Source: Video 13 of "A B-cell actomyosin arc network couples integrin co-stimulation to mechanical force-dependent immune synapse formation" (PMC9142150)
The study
The authors use super-resolution imaging of mouse B cells on antigen-coated glass or planar lipid bilayers, with or without the integrin ligand ICAM-1, to study how actin and myosin are organised at the immune synapse and what they do there.

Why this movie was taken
It is part of a set comparing germinal center (GC) B cells that differ in how antigen is distributed at the synapse. It shows one live primary GC B cell from a GFP-myosin 2A knockin mouse, on a bilayer carrying fluorescent anti-immunoglobulin antibodies as surrogate antigen (magenta). Green is GFP-myosin 2A. The related figure's bilayers also contained unlabelled ICAM-1; this caption does not mention it. No inhibitor is mentioned. Single merged panel, TIRF-SIM, one image every 5 s for 180 s; clock in min:s. Scale bar 5 µm.

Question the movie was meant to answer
Where are myosin 2A and antigen in this GC B cell's synapse, and how do their distributions behave over time?

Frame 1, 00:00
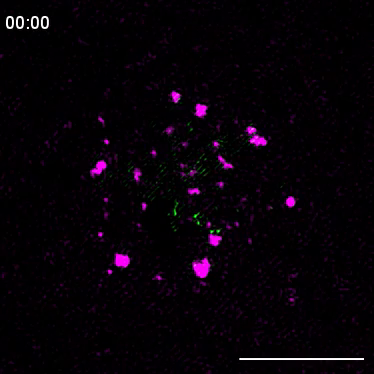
The system is the immune synapse of a germinal center B cell, where B-cell receptors bind anti-immunoglobulin held on a fluid bilayer. Bound receptors gather antigen into microclusters and signal to the actin cytoskeleton. Myosin 2A assembles into bipolar filaments about 0.3 µm long (PMC5829915) that pull on actin. In naive B cells microclusters merge into a central cluster (PMC8236648), and with integrin engaged, contracting actomyosin arcs can drag antigen-bound receptors there (reviewed in PMC12558678). Other work shows GC B cells extract antigen through several small peripheral clusters instead (PMC6414452), holding them on actin-rich membrane pods that hinder merging (PMC8236648). The movie asks which arrangement this cell adopts and whether it holds.

At the first time point the cell has already gathered antigen, but not into a central mass. The largest clusters, about 0.4–0.7 µm across, lie around the edge of a contact roughly 8 µm wide, with smaller ones scattered inside. Myosin 2A is sparse and forms no contractile ring: a few short filaments or puncta sit in the inner contact, and one pair abuts a large antigen cluster. That pair's spacing, about 0.25 µm, would fit the two head groups of a single filament, though this is a guess. The fainter parallel stripes may be SIM reconstruction pattern, so I would not read them as aligned filaments. Whether myosin is pulling on that cluster cannot be judged from one frame.

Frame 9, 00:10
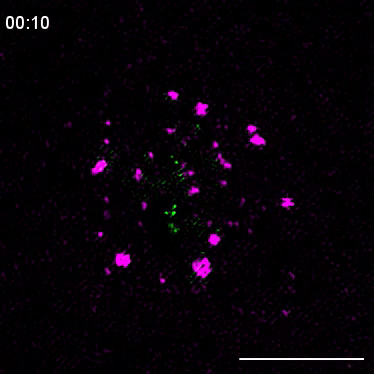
The GC B cell is remodelling its myosin 2A within seconds while its antigen stays put. The myosin pair abutting the large inner-edge antigen cluster dims by 5 s and is almost gone by 10 s, and the neighbouring puncta also fade. Meanwhile, the short elongated myosin structure nearer the center gives way to several puncta, with a brighter group just beside it. Filament disassembly and reassembly would explain this, but so would filaments moving in and out of the thin TIRF layer as the cortex lifts and settles.

The antigen cluster that lost its myosin neighbours does not move measurably, and the other large clusters shift by only about 0.1 µm, with no shared inward direction. So no centripetal sweep is under way. Brief myosin contact evidently did not drag that cluster sideways, though a pull toward the cell interior would be hard to see here. The pair fading together fits a single filament but does not prove it. The clusters' changing outlines may partly reflect SIM reconstruction.

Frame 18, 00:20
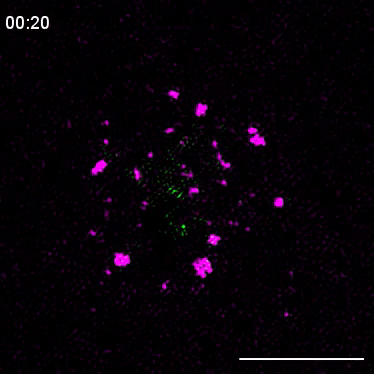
The GC B cell can move single antigen clusters abruptly, but it is not gathering them together. One large peripheral cluster jumps about 0.3 µm inward between 10 and 15 s, then stops. Its comb-like outline at 10 s may be a SIM motion artifact, suggesting it was already moving then. No myosin 2A is detectable beside it, so the force could come from actin flow, a retracting membrane edge or myosin too sparse or too deep for TIRF; a brief loss of anchorage is also possible.

Meanwhile, two small edge clusters shift 0.2–0.3 µm outward, and the other large ones hold within about 0.1 µm. That mix argues for local forces rather than a contact-wide contraction.

Myosin 2A keeps turning over in the inner contact: the bright off-center puncta break up by 15 s and mostly fade by 20 s, while short structures brighten nearer the center, about half a micrometer from an antigen cluster that stays put. Still no arc or ring forms.

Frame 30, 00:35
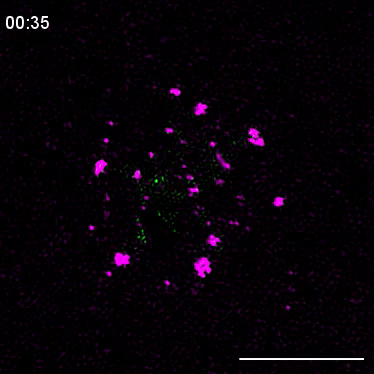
The GC B cell redeploys myosin 2A from place to place within its contact, briefly including an antigen cluster, but still without gathering antigen centrally. The short central structures lose definition by 25 s. At 30 s, myosin signal overlaps one large edge cluster, while short structures appear in the inner contact toward the opposite edge. By 35 s the overlap is gone, leaving a few puncta about 1 µm from another large cluster and one nearer the center.

The visited cluster changes outline and orientation but shifts less than 0.1 µm. This could be a brief local tug against well-anchored antigen, perhaps directed into the cell, but one time point cannot show force, and the striped overlap may be partly reconstruction pattern or the cortex dipping into the TIRF layer.

The other large clusters hold within about 0.15 µm, and a few small ones move 0.15–0.25 µm without a shared direction. Large peripheral clusters are therefore stable here, while the myosin visible in this interval changes within one or two 5 s steps.

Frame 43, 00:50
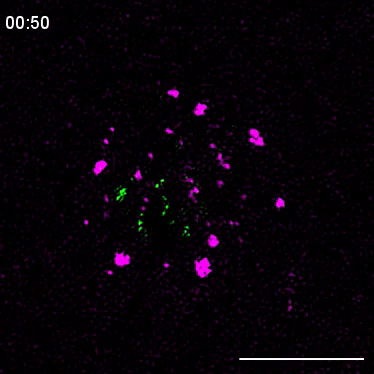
The GC B cell is concentrating myosin 2A into brighter, longer-lasting structures in the inner contact, while its large antigen clusters stay put. By 40 s, puncta brighten along one flank of a signal-poor patch and at one end of it. By 45 s, more appear on the opposite flank and toward the nearest cell edge, where a group of short elements builds up by 50 s. New filament assembly probably contributes, although cortex settling into the TIRF layer would look similar. The patch could be lifted membrane, so this loose, broken outline is not evidence of a contractile ring.

Two of these sites persist for 10–15 s, so myosin turnover is not equally fast everywhere in the contact.

The large clusters hold within about 0.1 µm. One small edge cluster apparently moves 0.7 µm inward, mostly by 40 s, with no myosin visible beside it, while another shifts 0.3 µm outward. An elongated inner cluster resolves into two puncta. Antigen movement thus remains local and is not obviously coupled to myosin.

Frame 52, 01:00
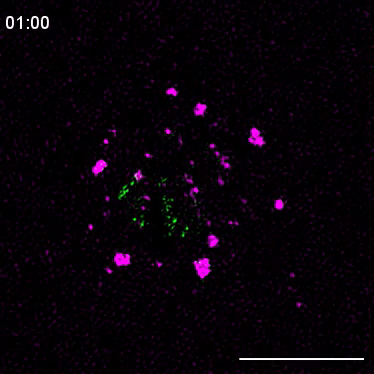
The GC B cell briefly links myosin 2A into a longer assembly, then loosens it again, while another persists beside an antigen cluster. At 55 s, the scattered puncta along one flank of the signal-poor patch fill in to a beaded row about 1.8 µm long, which would fit several short filaments collecting on a shared actin bundle. By 60 s the row is dimmer and more fragmented, so filament loss, reshuffling or cortex lifting could each explain its decline, and it still does not close into a ring.

The group near the cell edge lasts longer and becomes a streak leading to a small inner antigen cluster. Myosin signal overlaps that cluster at both 55 and 60 s, making it firmer than the earlier one-frame overlap, yet the cluster stays within 0.1 µm. Myosin may be loading it without sliding it, or pulling upward; neither force is measured here.

Large clusters hold, while two small peripheral ones move 0.25–0.3 µm, largely along the edge, so no central gathering begins.

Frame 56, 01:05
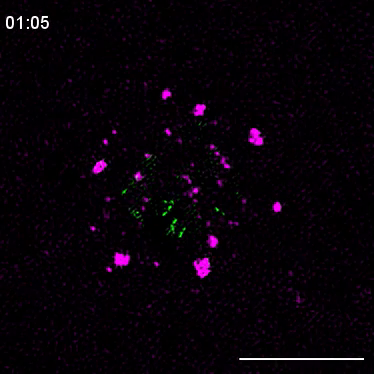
The GC B cell shifts its strongest myosin 2A signal away from the edge streak and toward the other flank of the signal-poor patch. By 01:05 the streak leading to the small inner antigen cluster has shrunk to about one short element, while the scattered puncta across the patch give way to fewer, brighter rods, some about 0.5 µm long. A few filaments stacking or joining end to end would fit, as would cortex settling into the TIRF layer. Their shared slant matches the faint stripes nearby, so I would not read alignment from it.

The small antigen cluster keeps only a trace of myosin overlap and stays within 0.1 µm, with no visible recoil. That gives no support for a strong sideways load on it, although an upward pull or a recoil faster than 5 s would be missed.

One peripheral cluster moves about 0.25 µm, mainly along the edge, with no myosin visible beside it. The other large ones hold within about 0.12 µm, so antigen remains peripheral.

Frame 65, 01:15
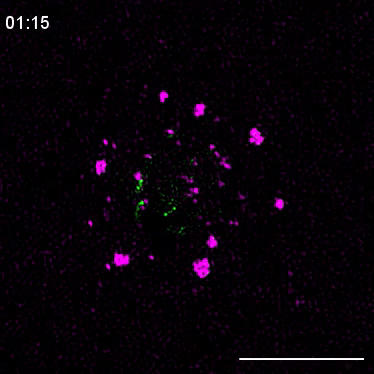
The GC B cell returns myosin 2A to the small inner antigen cluster while the rods on the opposite flank of the signal-poor patch are lost. At 01:10 myosin again overlaps that cluster, and puncta extend from it toward a fainter antigen pair. By 01:15 these form two short segments, about 0.4 and 0.65 µm long, one abutting the cluster and one touching the pair. The opposite rods persist at 01:10, then fade to a pair of puncta and a dim patch by 01:15, either disassembling or lifting out of TIRF.

Some myosin has now been at or beside this cluster since 00:55, so the decline at 01:05 was a dip, not a departure. Individual filaments may turn over at a lasting actin-rich site. The cluster still stays within 0.1 µm, so any pull is balanced, weak or directed upward.

The large clusters hold within about 0.15 µm. One small edge cluster moves about 0.3 µm, partly inward, and another about 0.5 µm, mainly along the edge, neither with myosin beside it. These small clusters are loosely held, but antigen is not gathering centrally.

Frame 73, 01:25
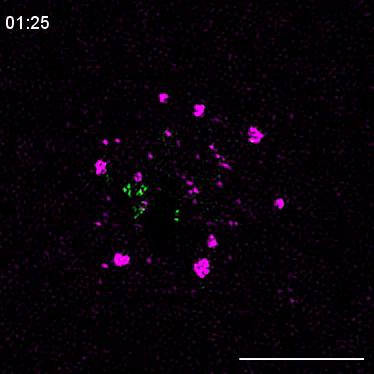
The GC B cell broadens its lasting myosin 2A site beside the small inner antigen cluster while myosin across the rest of the contact thins out. By 01:20 a second group of short elements has appeared on the edge-ward side, about 0.6 µm from the first, and both groups persist at 01:25 as clumps of puncta. This strengthens the idea of a local actin-rich site that retains myosin while its filaments rearrange. The segment touching the fainter antigen pair persists but is more broken. Scattered puncta visible elsewhere at 01:20 mostly disappear by 01:25, leaving a pair about 0.3 µm apart beside the signal-poor patch, through filament loss or cortex lifting out of TIRF.

The neighbouring cluster shifts only about 0.05 µm. It looks dimmer, but reconstruction variation could explain that, so it is not evidence of extraction.

Large clusters hold within 0.1 µm. One small edge cluster moves 0.3 µm inward without clear myosin beside it, and another moves about 0.2 µm with an outward component; there is still no shared centripetal flow.

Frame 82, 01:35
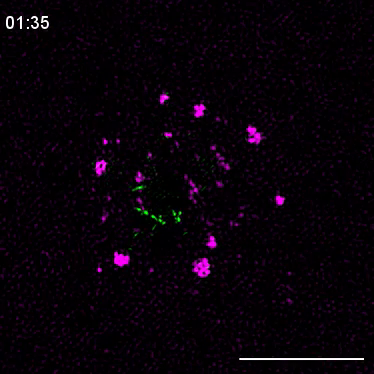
The GC B cell reorganises its lasting myosin 2A site into a broken, curved chain, the most arc-like arrangement so far. At 01:30 the clumps beside the small inner antigen cluster thin and spread, while puncta appear between them and the pair on the opposite flank. By 01:35 the clumps have given way to one rod about 0.45 µm long near the cluster and a beaded row about 1.2 µm long. The row runs from the fainter antigen pair along the inner border of the earlier signal-poor patch, stopping short of a now larger group, and its hollow side faces the contact center. Filaments collecting along a curved actin bundle would explain this, with cortex settling there possibly contributing. It is still a partial arc, not a closed ring.

The inner cluster stays within 0.1 µm. The fainter pair reshapes and shifts perhaps 0.2 µm edge-ward beside myosin, though its weak signal makes this uncertain. Large clusters hold within about 0.12 µm and one small edge cluster moves about 0.3 µm outward, so the partial arc has not swept antigen inward.

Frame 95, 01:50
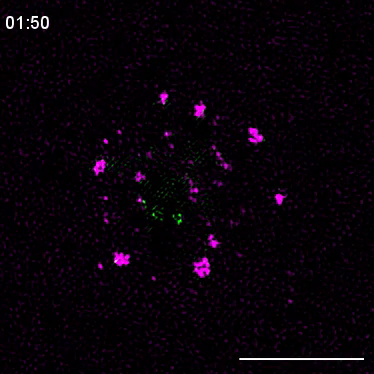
The GC B cell briefly sustains its partial myosin 2A arc, then takes it apart without forming a ring. The rod beside the small inner antigen cluster is gone by 01:40, while the beaded row persists and its end overlaps the fainter antigen pair. By 01:45 the row breaks into puncta, some about 0.2 µm nearer the center, which could be slight contraction or filament replacement. By 01:50 mainly a dim clump, one punctum beside the antigen and the opposite group remain.

Meanwhile, a short myosin signal overlaps a large edge cluster at 01:45 and, shifted toward its outer side, at 01:50. That cluster stays put, as does the inner one after losing its rod, so neither shows net sideways displacement or recoil; upward pulling remains untested.

Antigen puncta on the opposite side line up into a strand about 0.9 µm long, then separate by 01:50, without clear myosin; actin or a membrane fold might align them. Large clusters hold within about 0.15 µm, and two small ones move about 0.3 µm outward.

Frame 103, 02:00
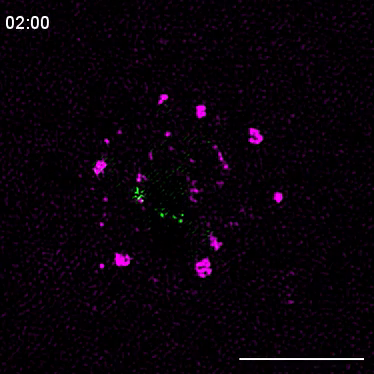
The GC B cell partly rebuilds its myosin 2A arc, then concentrates myosin again at the side where the inner antigen sits. At 01:55 puncta refill the row toward the opposite group, while faint ones appear around the fainter antigen pair. By 02:00 the row is down to a few puncta, and a bright tuft of short elements, about 0.6 µm long, fills the space between the pair and the small inner cluster, overlapping the pair's edge. Filaments reassembling on a lasting actin-rich site would explain this return, though cortex settling into the TIRF layer could contribute.

Both antigen structures stay within about 0.1 µm. The large edge cluster loses its myosin overlap by 01:55 without recoil, so sustained sideways loading there remains unsupported.

The antigen strand on the opposite side is continuous again, without clear myosin, so its earlier separation was transient or a reconstruction effect. Large clusters hold within about 0.1 µm; antigen remains peripheral.

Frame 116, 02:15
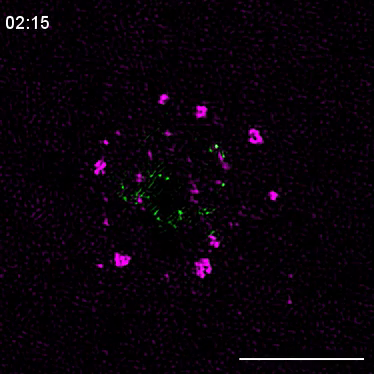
The GC B cell builds its most extensive myosin 2A arc yet, then spreads myosin over much more of the inner contact. From 02:05 to 02:10 the tuft between the two inner antigen structures compacts, the beaded row fills in to about 1.1 µm, and another group appears beyond it. Together they curve, with gaps, around part of a signal-poor patch that lies about 1.3 µm nearer the contact center than the earlier one. By 02:15 the arc loosens: short elements fan out around the inner antigen, and puncta appear on the opposite side. New filaments assembling, or a wider area of cortex settling into the TIRF layer, would explain the spread. The shared slant of the fanned elements could again be reconstruction pattern.

Myosin now touches the opposite antigen strand, overlapping one end, and abuts an inner-edge cluster. The strand previously lacked clear myosin, so its alignment preceded this contact.

One edge cluster drifts about 0.2 µm inward and a small one moves similarly; another small one shifts about 0.5 µm, largely along the edge. None has myosin beside it. The other large clusters hold within about 0.1 µm, so even this larger arc does not gather antigen centrally.

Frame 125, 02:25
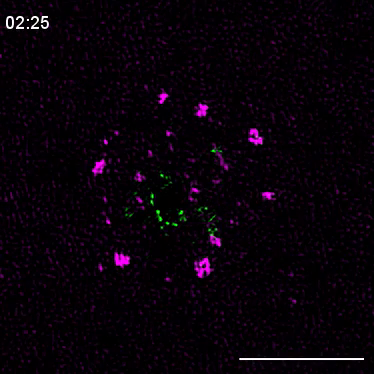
The GC B cell redistributes its spread-out myosin 2A back to the border of the more central signal-poor patch, forming its most ring-like arrangement so far. By 02:20 the fan around the inner antigen has broken into clumps, some nearer the cell edge. By 02:25 these have largely faded, and bright puncta trace over half of a patch about 1.2 by 2 µm, still open toward the central antigen puncta. Filaments accumulating on actin around the patch would explain this, as would the cortex lifting elsewhere. The arc sharpens without clearly narrowing, so contraction is not shown.

Myosin also stays at one end of the opposite antigen strand throughout, and a broken chain about 1 µm long reappears, leading to the inner-edge cluster. Neither antigen structure shifts more than about 0.1 µm, so even these repeated contacts do not slide antigen inward.

One edge cluster moves about 0.2 µm inward, mostly by 02:20, without visible myosin beside it. The other large clusters hold within about 0.1 µm, keeping antigen peripheral.

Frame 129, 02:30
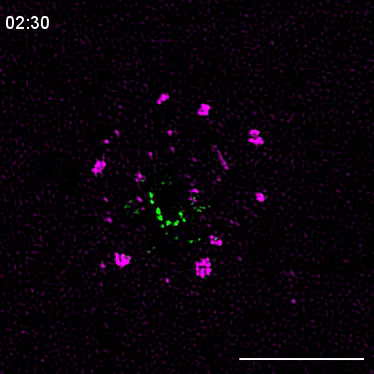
The GC B cell strengthens its myosin 2A arc in place while losing most myosin elsewhere in the contact. A U-shaped row of puncta about 2 µm long brightens along the signal-poor patch, although puncta at the far end fade, making it less ring-like than at 02:25. Several neighbouring puncta lie about 0.3 µm apart, which would fit the two head groups of bipolar filaments aligned along a shared actin bundle. They stay within about 0.1 µm and the limbs of the U do not close in, so filaments are probably being added to a held bundle, or the cortex there has settled deeper into TIRF; contraction is not visible.

Myosin leaves the end of the antigen strand, and the chain to the inner-edge cluster shrinks to a few puncta. Neither antigen structure recoils, though the strand looks straighter. Faint myosin now touches the central antigen puncta, which stay put.

One edge cluster compacts and moves about 0.3 µm inward without myosin beside it; the other large clusters hold within 0.1 µm.

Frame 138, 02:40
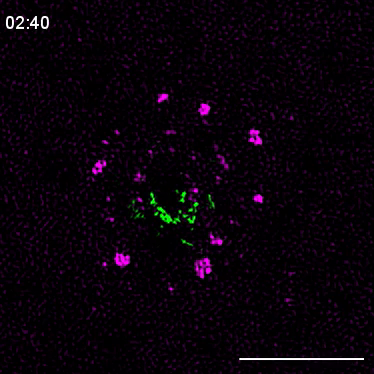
The GC B cell strengthens its myosin 2A arc into its densest form yet, apparently by adding filaments rather than contracting. By 02:35, the separate puncta along one limb and the base of the U have filled into a nearly continuous line about 1.7 µm long, while a lacy group builds the other limb. By 02:40 the line has broken again, but its base is wider, as if short filaments had stacked side by side along a shared actin bundle. Cortex settling into the TIRF layer could add to the brightening.

The base stays within about 0.1–0.2 µm and the second limb spreads outward about half a micrometer, so the arc as a whole does not narrow, though new clumps appear inside its opening next to the central antigen puncta. Those puncta stay put.

The antigen strand shortens to about half its length without clear myosin. All the large clusters hold within 0.1 µm, so even this dense inner arc leaves antigen peripheral.

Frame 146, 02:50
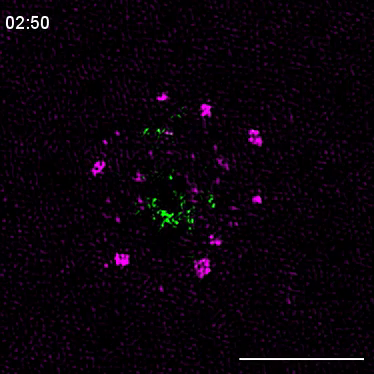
The GC B cell begins to break up its dense myosin 2A arc while building a second site across the contact. By 02:45 the arc's base compacts into a clump, with a thin spike about half a micrometer long pointing toward the nearest cell edge. By 02:50 the spike is nearly gone, the base is an open, branched patch, and both limbs are mostly separate puncta. Stacked filaments dispersing or disassembling would explain this, as would the cortex lifting partly out of TIRF. The base stays within about 0.1 µm and the limbs do not close in, so the arc loosens without visibly contracting.

On the opposite side, faint puncta at 02:45 become a broken row about 0.9 µm long, overlapping a small antigen cluster. That cluster stays within 0.1 µm, so contact again brings no sideways movement.

One small edge cluster apparently moves 0.4 µm along the edge and another 0.3 µm inward, neither with myosin beside it. The large clusters hold within 0.1 µm, keeping antigen peripheral.

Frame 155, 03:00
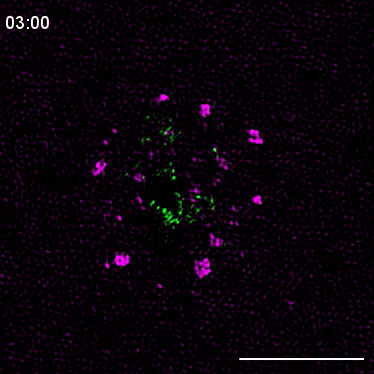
The GC B cell keeps its myosin 2A arc to the end, but as discrete filaments rather than a contracting bundle. By 02:55 one limb fills into a curved line about 1 µm long beside the still-dense base. By 03:00 the base opens into a ladder of short rods and the other limb into puncta about 0.27 µm apart, again fitting the head groups of bipolar filaments. The limbs stay about 1 µm apart, so there is turnover or spreading without visible narrowing.

Across the contact, the row beside the small antigen cluster gathers around it, then scatters into short elements. Myosin also returns at 02:55 and 03:00 to the antigen punctum at the end of the former strand, where it sat from 02:15 to 02:25, so that site may keep an actin structure that recruits filaments again. Neither antigen structure shifts more than about 0.1 µm.

The large clusters again hold, with no clear myosin on them. Over three minutes, this cell keeps most antigen peripheral while dynamic myosin works mainly in the inner contact, with no complete contractile ring or central antigen gathering. Whether myosin pulls antigen upward remains unmeasured.

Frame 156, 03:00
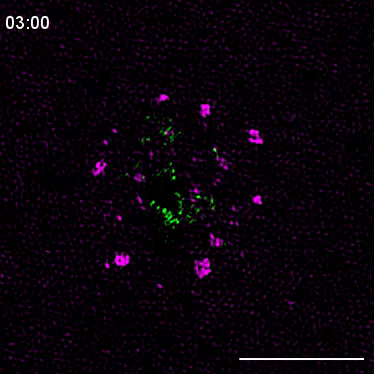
The GC B cell shows no new behavior here: the clock still reads 03:00 and every myosin 2A punctum and antigen cluster matches the previous frame, so this is the last time point repeated. Since myosin has rearranged in every earlier 5 s interval, an exact match reflects the duplicated image, not a pause in filament turnover or a newly stabilized arc. The antigen clusters' identical positions likewise add no evidence that they are anchored.

The conclusion at 03:00 therefore stands: most large antigen clusters remain peripheral while myosin 2A occupies a partial, changing arc in the inner contact.

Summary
This germinal center B cell holds B-cell receptor-bound antigen in separate clusters while myosin 2A filaments assemble and disperse inside them. At 00:00, large antigen clusters already lie around a contact about 8 µm wide, and myosin is sparse. Until about 00:50, most myosin puncta change within one or two 5 s intervals. Myosin then returns repeatedly beside a small inner antigen cluster (00:55–01:25) and forms a partial arc by 01:35. That arc breaks up by 01:50, re-forms, becomes most ring-like at 02:25 and densest at 02:40, then loosens into discrete elements by 03:00. Its limbs stay about 1 µm apart, so turnover on a lasting actin structure is the likely explanation, although actin is unlabelled and cortex settling into the TIRF layer could contribute.

Most large clusters end within about 0.2 µm of where they began. The two smallest of them do not: one drifts about 0.5 µm along the edge, and another steps about 1.3 µm inward. Several of the small edge clusters wander 0.3–0.7 µm within a minute, in mixed directions.

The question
For this cell, the movie answers the question clearly for location and dynamics, but only partly for how myosin relates to antigen. Antigen stays mainly in peripheral clusters, with smaller inner puncta and no central mass (compare 00:00, 01:35 and 03:00); the GC cell in Video 12 instead fills much of its contact with a near-continuous antigen network. Myosin 2A works mostly inside the periphery, as changing puncta and a partial arc (01:35, 02:30), with further groups across the contact by 03:00. Contacts with antigen are mostly brief and show no clear sideways pulling. No complete contractile ring or contact-wide inward sweep appears. One cell without inhibitor, force sensor or depth information cannot show whether myosin extracts antigen, or how common this pattern is.

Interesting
1. One edge cluster moves about 1.3 µm inward in steps (mainly 00:15 and 02:15–02:40) while larger neighbours hold. A small cluster elsewhere on the edge also moves about 0.8 µm inward between 02:00 and 03:00. Neither has myosin within about 0.75 µm while moving. Perhaps larger clusters are better anchored, and local actin flow or edge retraction moves the rest. The displacements are clear; the cause is a guess. Tracking clusters with labelled actin and membrane, with and without blebbistatin, would test this.

2. Myosin borders two signal-poor patches in turn: one nearer the cell edge (00:40–00:55), then one about 1.3 µm closer to the center (02:05–02:40), around which the arc changes without narrowing. The patches could be lifted membrane bordered by held actin bundles. I am fairly sure they are separate places, unsure of the structure. Interference reflection imaging plus an actin marker would show whether membrane lifts there.

3. A short antigen rod and a neighbouring punctum, already close at 00:00, join into a straight strand by 01:45, before visible myosin contact. Myosin then sits at one end at 02:15–02:25 and returns there at 02:55–03:00. An actin fiber or membrane fold might organise both. Confidence is low because the signal is weak and reconstruction could join puncta. Faster imaging with membrane and actin labels, checked against raw TIRF, would help.

